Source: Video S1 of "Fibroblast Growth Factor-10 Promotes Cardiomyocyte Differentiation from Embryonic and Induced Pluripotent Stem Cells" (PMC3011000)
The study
The authors grow mouse embryonic stem cells (CGR8 line) as hanging drops without leukemia inhibitory factor, so that they form cell aggregates called embryoid bodies, then keep these in suspension. They test how adding or blocking members of the FGF family, especially FGF-10, affects differentiation into heart muscle cells. The cells carry EGFP driven by the cardiac-specific α-myosin heavy chain promoter, which marks heart muscle cells.

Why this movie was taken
It is the untreated control (no FGF-10 added) in a set of four real-time movies: bright field and EGFP fluorescence, each for control and for 100 ng/ml FGF-10. This one is a single grey bright-field panel, so the EGFP reporter is not seen. It has 13 frames of 416 by 368 pixels. The day of differentiation, frame interval and scale are not given, and no clock or scale bar is visible in the frames supplied.

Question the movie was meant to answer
What movement, if any, do untreated cells show, where in the field, and how coordinated is it?

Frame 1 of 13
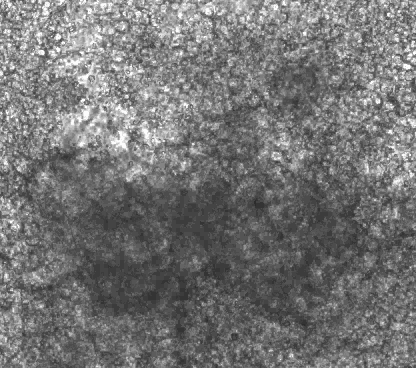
The embryoid body is a mass of mouse embryonic stem cells which, once leukemia inhibitory factor is withdrawn, leave pluripotency and form derivatives of the germ layers, including mesoderm that can become heart muscle. Here the mass seems to have spread into an outgrowth: its cells pack so thickly toward the centre that they block the transmitted light, while toward the margins the layer thins and small, rounded, refractile cells or debris can be told apart. The uneven dark core probably reflects piled-up tissue, but darkness does not identify cardiomyocytes, and the α-myosin heavy chain reporter is not seen in this channel.

In cardiomyocytes from other work, spontaneous depolarization opens calcium channels, calcium releases more calcium from the sarcoplasmic reticulum, and myosin pulls on actin in sarcomeres. Gap junctions pass the depolarization on, so that coupled cells shorten nearly together and drag passive neighbours with them.

This untreated culture tests how much of that machinery arises without added FGF-10, relying on whatever signals the cells make themselves. A single frame cannot show whether any cell contracts, or at which phase of a beat it was caught. The evidence will be repeated, returning displacement of the tissue, and whether it is local or shared across the mass.

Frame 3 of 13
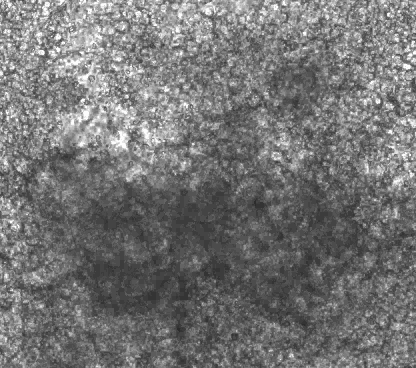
The tissue shows no resolvable contraction over these three frames. Landmarks within the dense core, the thinner tissue around it and the rounded cells toward the margin all keep their positions relative to one another, so no group of cells visibly shortens and no neighbours are pulled along. The faint texture changes in the core carry no consistent direction, and image compression there could hide very small movements.

This stillness does not yet show that the untreated cells lack cardiomyocytes. Any that are present could be resting between beats, with cytosolic calcium low and myosin largely held off actin by the troponin–tropomyosin system. They could also be too few, too immature or too deeply buried to move the surrounding mass. Because the frame interval is unknown, the length of this quiet spell cannot be compared with a normal beating cycle.

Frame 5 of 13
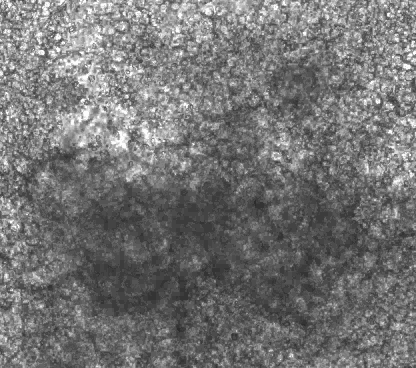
The embryoid body still shows no contraction that can be resolved. The small dark landmarks in the core, the paler tissue patches beside them and the rounded cells toward the margin keep their spacing, so no group of cells visibly shortens or pulls on its neighbours. The fine texture of the dense core does change slightly by the last frame, but without a shared direction. Compression could account for that, so it cannot be read as the start of a beat.

The quiet spell now covers five frames. A large wave of shortening spreading through electrically coupled cardiomyocytes should have displaced these landmarks, so none was captured here. A weak contraction by a small or deeply buried group remains possible, because the surrounding non-contracting tissue would probably absorb much of its pull. A long pause between beats also remains possible, since the frame interval is unknown.

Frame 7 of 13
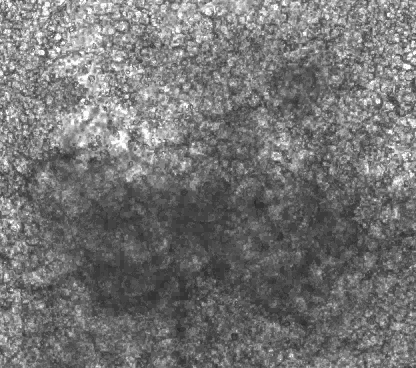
The embryoid body remains mechanically quiet, with no coordinated contraction resolvable through frame 7. The small dark landmarks in the dense core and the paler patches between them keep their spacing, and the rounded cells toward the margin hold their places, so no cells visibly shorten or drag their neighbours. The core's fine texture flickers slightly without any shared direction but stays as sharp as before, which compression could explain.

The stillness also covers slower behaviour: no cells are seen migrating or rearranging, although the unknown frame interval may simply be too short to show it. Just over half the movie has now passed without a beat. That makes strong, frequent beating across this field less likely, provided the frames are not so close together that they all fall within one resting phase. It does not separate absent cardiomyocytes from sparse, immature or resting ones, because cells can switch on the α-myosin heavy chain promoter without moving the tissue around them.

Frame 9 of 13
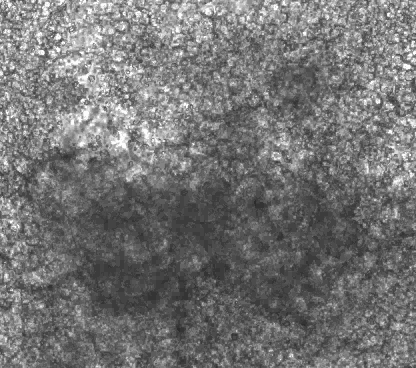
The embryoid body stays mechanically quiet through frame 9, with no contraction that can be resolved. Within the dense core, the small dark landmarks and the paler patches keep their spacing, and the rounded cells toward the margin do not move with or against them. Only the core's finest texture flickers, without a shared direction, and compression is the likelier cause.

Nine frames have now passed without the tissue being displaced and returning, so there is still no movement whose location or coordination could be judged. If cardiomyocytes are present, they are not visibly acting as a mechanically connected group in these frames. Cells that make contractile proteins may still lack aligned sarcomeres or enough pacemaker activity to start a beat, but bright field cannot tell those possibilities apart. Nor can this control alone show that missing FGF-10 explains the stillness.

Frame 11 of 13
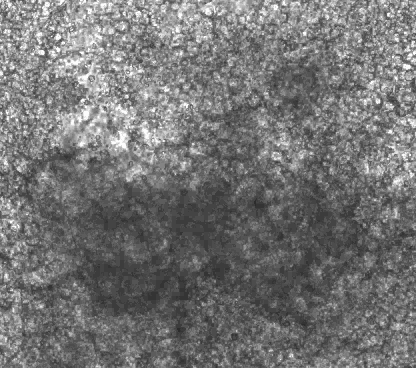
The embryoid body remains mechanically quiet through frame 11, with no contraction that can be resolved. The landmarks inside the dense core keep their spacing from each other and from the thinner tissue below it, and the rounded cells toward the margin also hold still. The core's fine texture changes only in patches that match compression blocks, so it gives no evidence of cells shortening.

With two frames left, even one full beat at the end could not establish a rhythm. The stillness fits untreated cells that have formed few or no working cardiomyocytes here, or cardiomyocytes too weak to move the tissue around them. A long resting phase is still possible because the frame interval is unknown. The companion EGFP movie could show whether cells have switched on the α-myosin heavy chain promoter without producing visible contraction.

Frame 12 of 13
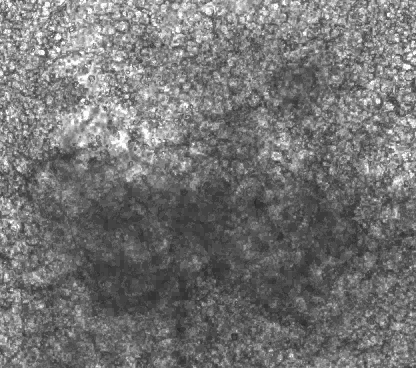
A local group of cells at the margin is displaced together in frame 12, the first coherent movement in this untreated tissue. The sheet of rounded cells beyond the small dense patch, on its side away from the main core, shifts toward the edge of the field along a front spanning about two-fifths of the field width. The shift is tiny, about 0.3 to 0.7 pixels, or no more than roughly a tenth of a rounded cell's width. It is largest at the field edge and fades with depth, to about half within 30 pixels, while the dense core shows no coherent shift. A smaller patch at the margin beside the dense patch also shifts weakly, by 0.1 to 0.2 pixels, in nearly the opposite direction.

This pattern is what a contraction centred at or just outside the field edge would produce: attached neighbours are drawn toward it, and the pull weakens as compliant tissue absorbs it. The vectors along the edge lean toward one spot, which supports a local source over a shift of the whole culture. Cardiomyocytes are the probable source, but bright field does not identify the cells, and whether the tissue springs back is not yet known. The second patch could be tissue drawn the other way or a separate weak contraction.

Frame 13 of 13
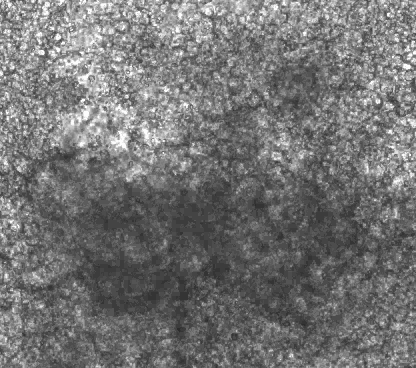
The displaced margin springs back in frame 13. The rounded cells beyond the small dense patch return to within about 0.1 pixel of where they stood in the first eleven frames, and the weakly shifted patch beside it also returns. The dense core and the bright refractile cells along its border keep their places throughout, so the movement belonged to one part of the tissue.

A quick pull followed by recoil is what a contraction does: in cardiomyocytes generally, calcium falls, myosin lets go of actin and the stretched surroundings recover their shape. It is therefore probably a local beat, seen near its edge. The answer for this untreated control is one small, transient twitch-like movement at the margin, with neighbouring cells shifting together there, and no shared contraction of the mass. One event in 13 frames at an unknown interval gives no beating rate or rhythm, and an outside pull by tissue beyond the field would look similar. The movie does not identify cardiomyocytes, and the FGF-10-treated movie is needed to test whether the factor changes this behaviour.

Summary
Mouse embryonic stem cells that aggregate without leukemia inhibitory factor leave pluripotency, and some of their mesoderm can become cardiomyocytes. From other work, these cells beat when spontaneous depolarization raises cytosolic calcium, which lets myosin pull on actin. Gap junctions spread the depolarization (PMC9866089), and attached neighbours are dragged along and then released.

This untreated tissue stayed still for eleven frames, with no resolvable displacement in the dense core, the thinner tissue or the rounded cells. In frame 12 a sheet of rounded cells at the margin, beyond the small dense patch and away from the main core, shifted together toward the field edge by about 0.3 to 0.7 pixels. In frame 13 it returned. The shift faded with depth and did not reach the core, as expected if a local contraction at or outside the field edge pulled on compliant tissue.

The real duration is unknown. The cells that pulled were probably cardiomyocytes, but this channel does not identify them.

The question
The untreated cells show one small, brief movement, in frame 12, confined mainly to the margin beyond the small dense patch. Cells along a front of about two-fifths of the field width shift in the same general direction in the same frame and recover in the next, so the movement is coordinated locally. The core does not take part, so it is not coordinated across the mass. A weaker patch at the margin beside the dense patch shifts in nearly the opposite direction in the same frame.

The movie answers the question partly. Frames 11, 12 and 13 give the location and the return, but one event cannot establish a rhythm or rate. The source may lie outside the field, so its size and full strength are unknown. In the companion EGFP movie labelled as control, one cluster of reporter-positive cells jerks and returns at two separated times while another barely moves, which supports brief, local beating in untreated cultures; whether it shows this same tissue is not established. Neither movie alone shows an effect of FGF-10.

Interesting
First, a small dense patch lies between the main core and the margin that moved. It could be a separate site of differentiation or simply thicker tissue. I am confident it is there, but not of its identity, and the movement was strongest beyond it rather than in it. Imaging the α-myosin heavy chain reporter in the same field, with α-actinin staining, would show whether cardiomyocytes lie there or past the field edge.

Second, the patch at the margin beside that dense patch moved weakly and almost oppositely in frame 12. It might be passive tissue stretched by the first pull or a second weakly contracting group; my confidence in either is low. Faster imaging of a wider field with a calcium indicator would separate these, because only a contracting group should show its own calcium rise.

Third, a bright, streaked patch borders the core and keeps its shape. It might be thinner tissue, a fluid-filled cavity or aligned matrix, though focus and refraction could produce the same look, so confidence is low. A focal series with laminin, collagen and actin staining would test this, and stretching the tissue gently would show whether it is stiffer there.

